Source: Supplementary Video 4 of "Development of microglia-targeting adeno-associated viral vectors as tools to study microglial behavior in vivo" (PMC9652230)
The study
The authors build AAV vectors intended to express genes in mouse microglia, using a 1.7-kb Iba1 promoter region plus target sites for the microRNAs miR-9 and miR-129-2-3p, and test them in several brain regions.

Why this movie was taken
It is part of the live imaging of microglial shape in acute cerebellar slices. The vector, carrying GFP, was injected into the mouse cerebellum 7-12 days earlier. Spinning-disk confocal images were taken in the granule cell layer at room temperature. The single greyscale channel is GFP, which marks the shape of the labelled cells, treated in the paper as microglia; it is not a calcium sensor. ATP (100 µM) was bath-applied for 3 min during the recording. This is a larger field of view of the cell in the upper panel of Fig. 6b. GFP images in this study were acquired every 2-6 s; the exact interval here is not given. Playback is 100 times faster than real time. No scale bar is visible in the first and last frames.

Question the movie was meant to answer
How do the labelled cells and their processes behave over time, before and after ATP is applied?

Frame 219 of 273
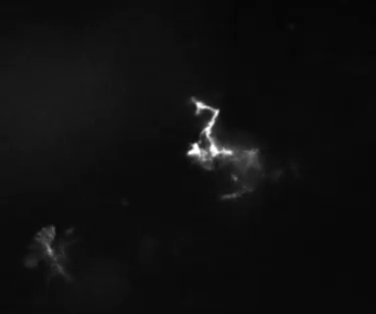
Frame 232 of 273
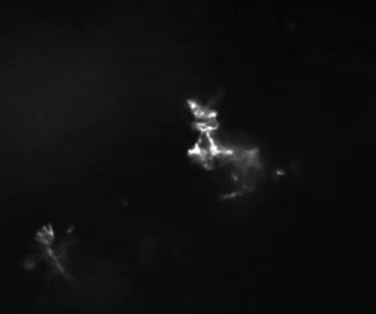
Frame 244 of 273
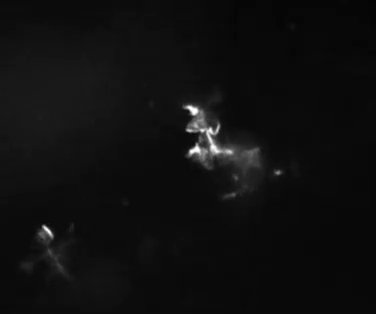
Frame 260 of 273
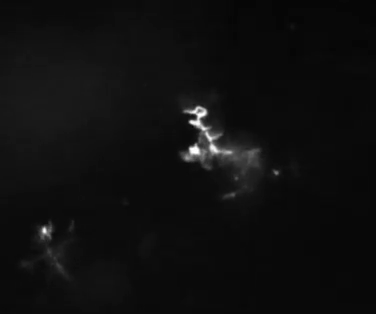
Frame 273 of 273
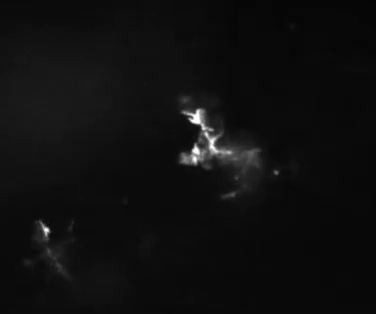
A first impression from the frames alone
Broad sheets erupt from the side of a slender shaft, then refold within about 25 frames. Seen: a veil appears beside the middle of the shaft by 226, while the far foot fills in. By 232-234 two facing sheets replace the single shaft outline, by 241-244 they form a lopsided ruffle with a hook, and by 249-257 the structure is slender and jointed again. The spreading is lateral and partly from the shaft rather than only at the tip. Known: ATP and ADP can induce ruffling in cultured microglia. Inference: the shaft may switch from bundled to branched actin along its length. The alternative is a ribbon-shaped process twisting through the optical section, which would look wide face-on and narrow edge-on without any new actin.

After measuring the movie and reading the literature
Brain immune cell's arm unfurls, then rebuilds elsewhere
In one microglial cell in a mouse brain slice, filmed after ATP was added, a thin bent arm opened into a broad folded patch within about half a minute and a thin arm then reappeared along a different line, but a single optical plane cannot show whether membrane grew or merely turned.

What cannot be settled comes first. This is one event in one process of one cell (n = 1), filmed in one optical plane with a cytoplasmic marker. No z-stack, actin marker, inhibitor or vehicle control exists, so growth versus turning, the proposed bundled-to-branched actin switch, and a role of ATP in this event are untested.

The shape change itself is real. Between frames 218 and 225 a faint web fills the inside of a bent arm while the arm is still bright. By 230 two facing sheets have replaced its outline, by 240 there is a ruffle with a hook, and by 250 the arm is slender again. Width at one level rose from 10 to 33 pixels and fell to 19; area rose from 650 to 953 pixels and fell to 736. Drift, focus and saturation do not explain this.

The first reader's 'refold' needs correcting. The old limb was lost and the new one lay about 6-7 um to the side (scale inferred from Fig. 6b). The patch was a stage in rerouting the arm.

For spreading: the edge advanced gradually, about 10 um per minute, web and limb coexisted, and summed signal in the arm rose 24%. Against added membrane: that sum was already climbing before the event, the whole-cell sum rose only 3%, half of the mid-shaft gain matched loss at the bend, and dim material lay out of focus above. A sharpness test was inconclusive. The second cell's fan compacted with little change in sum. I put ordinary ruffling at about 60% and a turning ribbon at about 30%.

Related shapes appear in 3 of 3 other GFP movies viewed, on sampled frames: fans and cups after ATP in Video 5, and folded sheets and a rod-to-ring change without ATP in Videos 3 and 2. So ATP is not needed for sheets as such. Shaft-side spreading with rerouting was clear only in the one event.

The source paper prints the stages at 360, 420 and 480 s in Fig. 6b, but its text reports only increased motility after a delay; the review file and supplement do not discuss it. The nearest paper opened, PMC7250868, shows cups at microglial process ends forming and retracting in about four minutes in slices. What is left as new is the shaft-side position and shifted limb, once: a modest single-cell example of known behaviour.

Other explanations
1. Existing ribbon or fold turning or moving through the optical plane, about 30% as the main cause. For: single plane, near-constant whole-cell sum (+3%), bend loss matching half of the gain, out-of-focus material. Against: web and old limb coexist at 222-225; gradual edge advance; different final path. Not excluded, and both processes can act together.
2. Cup-like engulfment of an unlabelled object, about 10%, could overlap with the best reading. For: concave gap, two facing lips, dark slit (228-232). Against: I saw no persistent round void or vesicle moving to the cell; no target is labelled.
3. Drift, focus jump, bleaching, splicing, compression or saturation, below 3%. Against; the stages are printed in Fig. 6b.
4. Process of another cell crossing the plane, below 5%. Against: web is continuous with shaft and foot.
Trigger (separate question): ATP, light damage or slice stress cannot be separated with n = 1 and no vehicle control.

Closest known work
Nearest: PMC7250868 (opened). Two-photon imaging of microglia in spinal cord slices; processes end in phagocytic cups, one example forming and retracting in about 4 min, in control and more often in injured tissue; surface-area peaks coincide with cups. Same: transient broad membrane structures on slice microglia over minutes. Differs: at process ends, about 1 min sampling, no shaft-side web or rerouting in the passages read.
PMC8042924 (opened): Rac1 photoactivation in RPE1 cells gives lamellar ruffles that unfurl, fold, rotate and collapse. Same: sequence. Differs: cultured epithelial cells, artificial trigger.
PMC4916329 (opened): ATP-dependent wrapping of swollen axons by microglial processes, 3-min sampling.
PMC13296839 (opened): ATP in slices, proximal extension and distal retraction; no sheets in passages read.
PMC13365027 (opened): no relevant match. PMC3749130 (abstract only): bradykinin enlarges microglial lamellipodia.
ATP/ADP ruffling of cultured microglia is remembered, not verified (a check did not return it).
Left as new: the shaft-side location and the shifted limb, in one event.

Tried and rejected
First intensity box (from y=112) cut off the foot; its process values were replaced by y=90-146. Web sharpness test: inconclusive, 0.28-0.35 to frame 234 with no blurred-to-sharp trend, 0.18 at 244. Return to the starting shape: rejected. ATP needed for sheets: rejected, folded sheets and rings in basal Videos 2 and 3. Drift, focus, saturation: rejected. Net addition of material: not established; whole-cell sum +3% only and the process sum was rising beforehand. Second cell: fan area 417 px (222) to 261 (264), peak 131 to 235, sum 26.3k to 23.9k, so compaction or turning suffices there.

